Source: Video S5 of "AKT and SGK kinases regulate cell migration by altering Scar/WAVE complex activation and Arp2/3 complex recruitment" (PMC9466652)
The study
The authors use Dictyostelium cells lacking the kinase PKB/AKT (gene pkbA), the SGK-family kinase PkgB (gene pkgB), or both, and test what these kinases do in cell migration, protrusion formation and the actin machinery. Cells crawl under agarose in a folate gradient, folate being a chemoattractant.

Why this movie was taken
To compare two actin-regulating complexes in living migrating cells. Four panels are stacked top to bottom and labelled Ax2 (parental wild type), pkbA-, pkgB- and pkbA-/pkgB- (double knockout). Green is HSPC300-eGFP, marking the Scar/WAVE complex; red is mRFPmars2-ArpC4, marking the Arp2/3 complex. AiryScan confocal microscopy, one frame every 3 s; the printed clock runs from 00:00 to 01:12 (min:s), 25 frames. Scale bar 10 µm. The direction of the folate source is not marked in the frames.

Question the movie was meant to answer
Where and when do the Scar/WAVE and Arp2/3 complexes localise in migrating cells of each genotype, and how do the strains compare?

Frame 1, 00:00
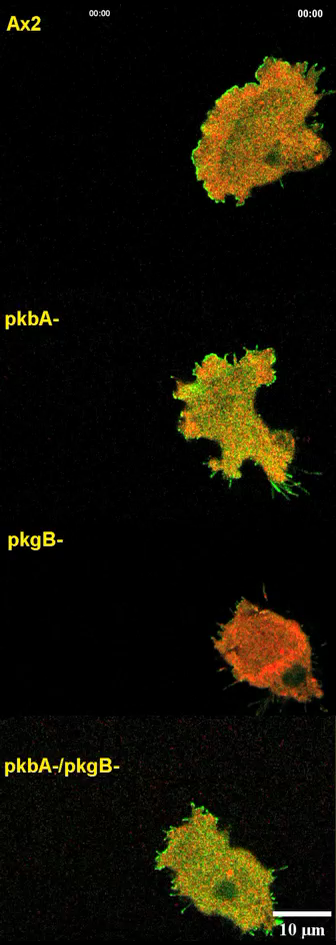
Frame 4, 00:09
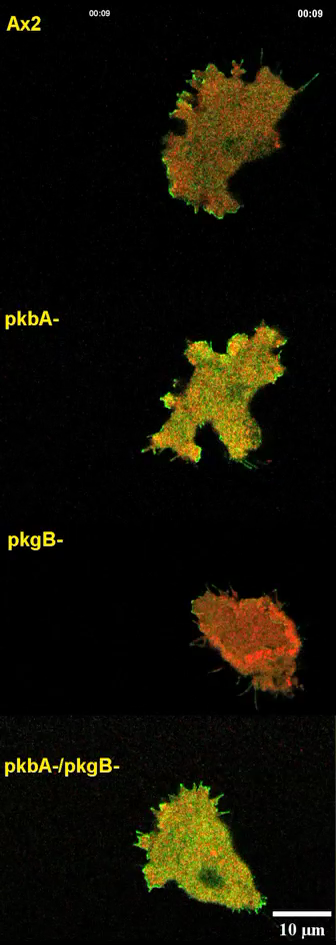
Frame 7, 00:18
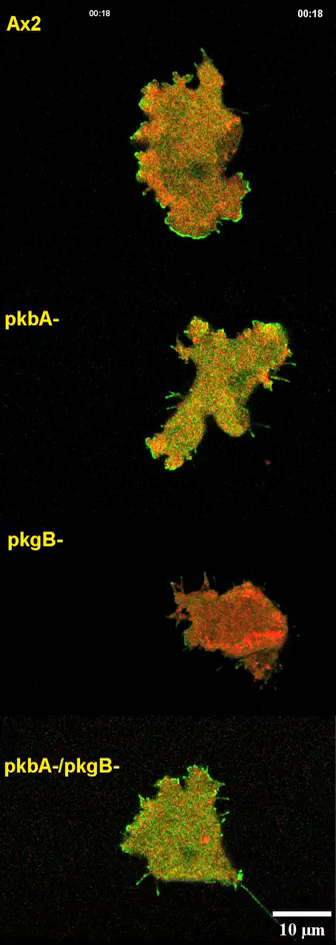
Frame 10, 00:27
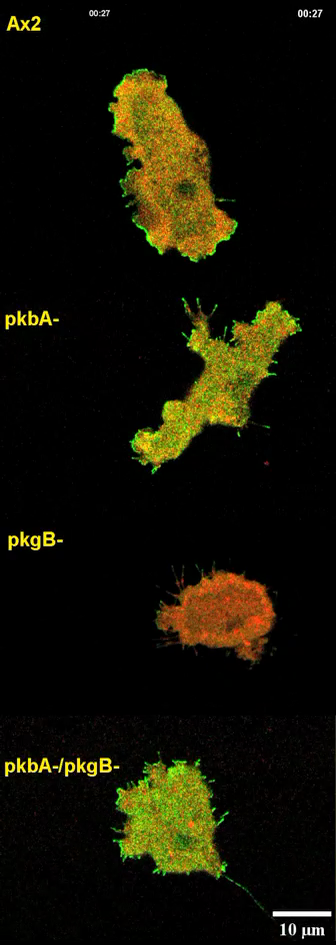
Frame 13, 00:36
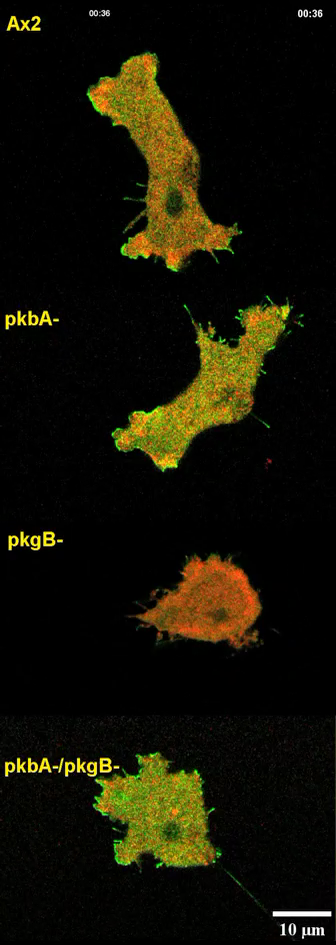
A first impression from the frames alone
The pkgB- cell holds ArpC4 in a line across its rear body, with little Scar/WAVE there and no protrusion. Seen: ArpC4 forms a curved line that in several frames (about 00:09-00:18) crosses the inside of the cell, between the main body and a dimmer trailing lobe, rather than following the outer edge. HSPC300 is not matched to it, and the membrane beyond it retracts. Established: Arp2/3 needs an activator, and in Dictyostelium the main non-Scar candidate at the surface is WASP. Inference: the line could be an old cortex left after the rear membrane detached (a bleb-scar-like structure), a contracted neck, or ectopic WASP-driven branching unmasked by PkgB loss. The notes treat it as a rear pool, but its internal position suggests a specific structure separating two compartments.

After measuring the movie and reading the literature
Mutant amoeba's Arp2/3 line joins body rim
In the one filmed amoeba lacking the kinase PkgB, a bright line of branched-actin machinery really crosses between body and tail, but it looks like the strongest part of an incomplete rim around the cell body that the paper's own figures also show, and what makes it is untested.

What could not be tested comes first. No marker for PIP3, active Ras, WASP, myosin or membrane is present, there is no Z-stack, and Video 5 has one pkgB- cell. The cause of the line is therefore open.

The line itself is real in that cell. In 8 of 8 straightened frames ArpC4 is 1.40-1.66 times the body interior, while HSPC300 on the same pixels is 0.99-1.13. That argues against a fold or thicker cytoplasm; lateral colour shift is small, axial shift untested. A common detector finds an interior patch of at least 5 µm² in 6 of 25 pkgB- frames, 2 of 25 Ax2 frames that I did not inspect, and none in the other two cells.

The line is probably part of something larger. By eye it joins an ArpC4 rim along the body edge. It crosses the bases of 2 of 3 lobes but not the left-front one, so the rim is incomplete. The deep line is gone in frames 13-17. HSPC300 is weak rather than absent: its maximum lies on the lobe side in 7 of 8 frames, and it rises modestly at the second lobe, where nearness to the nucleus inflates the figure. The ridge travelled 6.7 µm while the cell travelled 8.5 µm, so it is not fixed to the substrate.

Several measurements go against a special pkgB- rim. The mean rim peak is 1.18, against 1.12 in Ax2, and only 1.11 in frames 1-9; sector medians are equal in all four cells.

The authors already show the pattern. Fig. S4B outlines ArpC4 arcs in 4 of 4 pkgB- cells. Fig. 5A outlines a Scar annulus in one, and the text places Scar at the body periphery. Fig. 4A appears to use this cell, and the Discussion says 'Arp2/3 at rear in pkgB-'.

As to cause, basal Ras/PIP3 patches are known to be ringed by Scar and Arp2/3-rich inside, and PKBs restrain that network. A long-lived patch is thus plausible, about 40%; an Arp2/3-rich side cortex of a domed body is nearly as likely. The double mutant's lack of such a line counts against a simple feedback story. PIP3 imaging with Z-stacks would decide.

Overall: line confirmed, 'rear structure without Scar' narrowed, causes untested, pattern already in the paper.

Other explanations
1. Arp2/3-rich side cortex of a domed body with thin lobes beneath (about 35%). For: rim follows the body edge, a weaker rim in every strain, DIC granular body and thin lobes. Against: line lies up to 5 µm inside at the rear lobe. Z untested.
2. Contracted neck (about 10%). Against: band is wide and joins free edges. Myosin untested.
3. Cortex left after membrane detachment (about 10%). Against: it is not fixed to the substrate and grows to frame 6. It moves somewhat less than the cell, so a dragged scar is not fully excluded.
4. Fold, thickness or optical artefact (about 5%). Against: HSPC300 does not rise equally, and lateral channel offset is at most 0.3 px here. Axial colour offset untested. Saturated red pixels are at most 1.5% of the cell, but could be a large share of the band in frame 1; that would understate the ArpC4 rise.
Activator, not exclusive with 1-3: WASP is possible and untested. For: weak HSPC300 at the rear. Against: some HSPC300 at the second lobe.

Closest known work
Nearest: PMC9466652 (source, opened): shows the same arcs, apparently in this very cell, described as body or rear accumulation. Left as new: only the detail that the line borders lobes, that HSPC300 sits slightly outside it, and that it moves and fades; all in one cell.
PMC5154761 (passages opened): basal Ras/PIP3 patches ringed by Scar, more weakly by WASP. Differs: PIP3 imaged there; no pkgB- ArpC4 in passages read.
PMC2851664 (passages opened): actin waves divide an Arp2/3-rich inner area from an outer area. Differs: propagating waves.
PMC6413885 (passages opened): PKBs feed back negatively on the Ras/PIP3 network. Supports inference only.
PMC7616836, PMC6926487: search abstracts only.

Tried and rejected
Closed ring: withdrawn, 1 of 3 lobe bases uncrossed. Persistence of the deep line to frame 25: withdrawn. Strain-specific rim: not shown (mean rim and sector medians close in all four cells; one cell each). Automatic lobe-sector test: did not show enrichment at the rear lobe (0.91 and 0.99 in frames 1-2), probably because segmentation kept most of the lobe inside the body; it is also the source of the negative result at the left-front lobe, which agrees with the images by eye. Fixed substrate scar: argued against by motion. Lateral misregistration: at most 0.3 px here, but up to 0.7 px in Ax2 frame 1. Vacuole edge: line outlasts the disc. Profiles in checks were hand-placed.

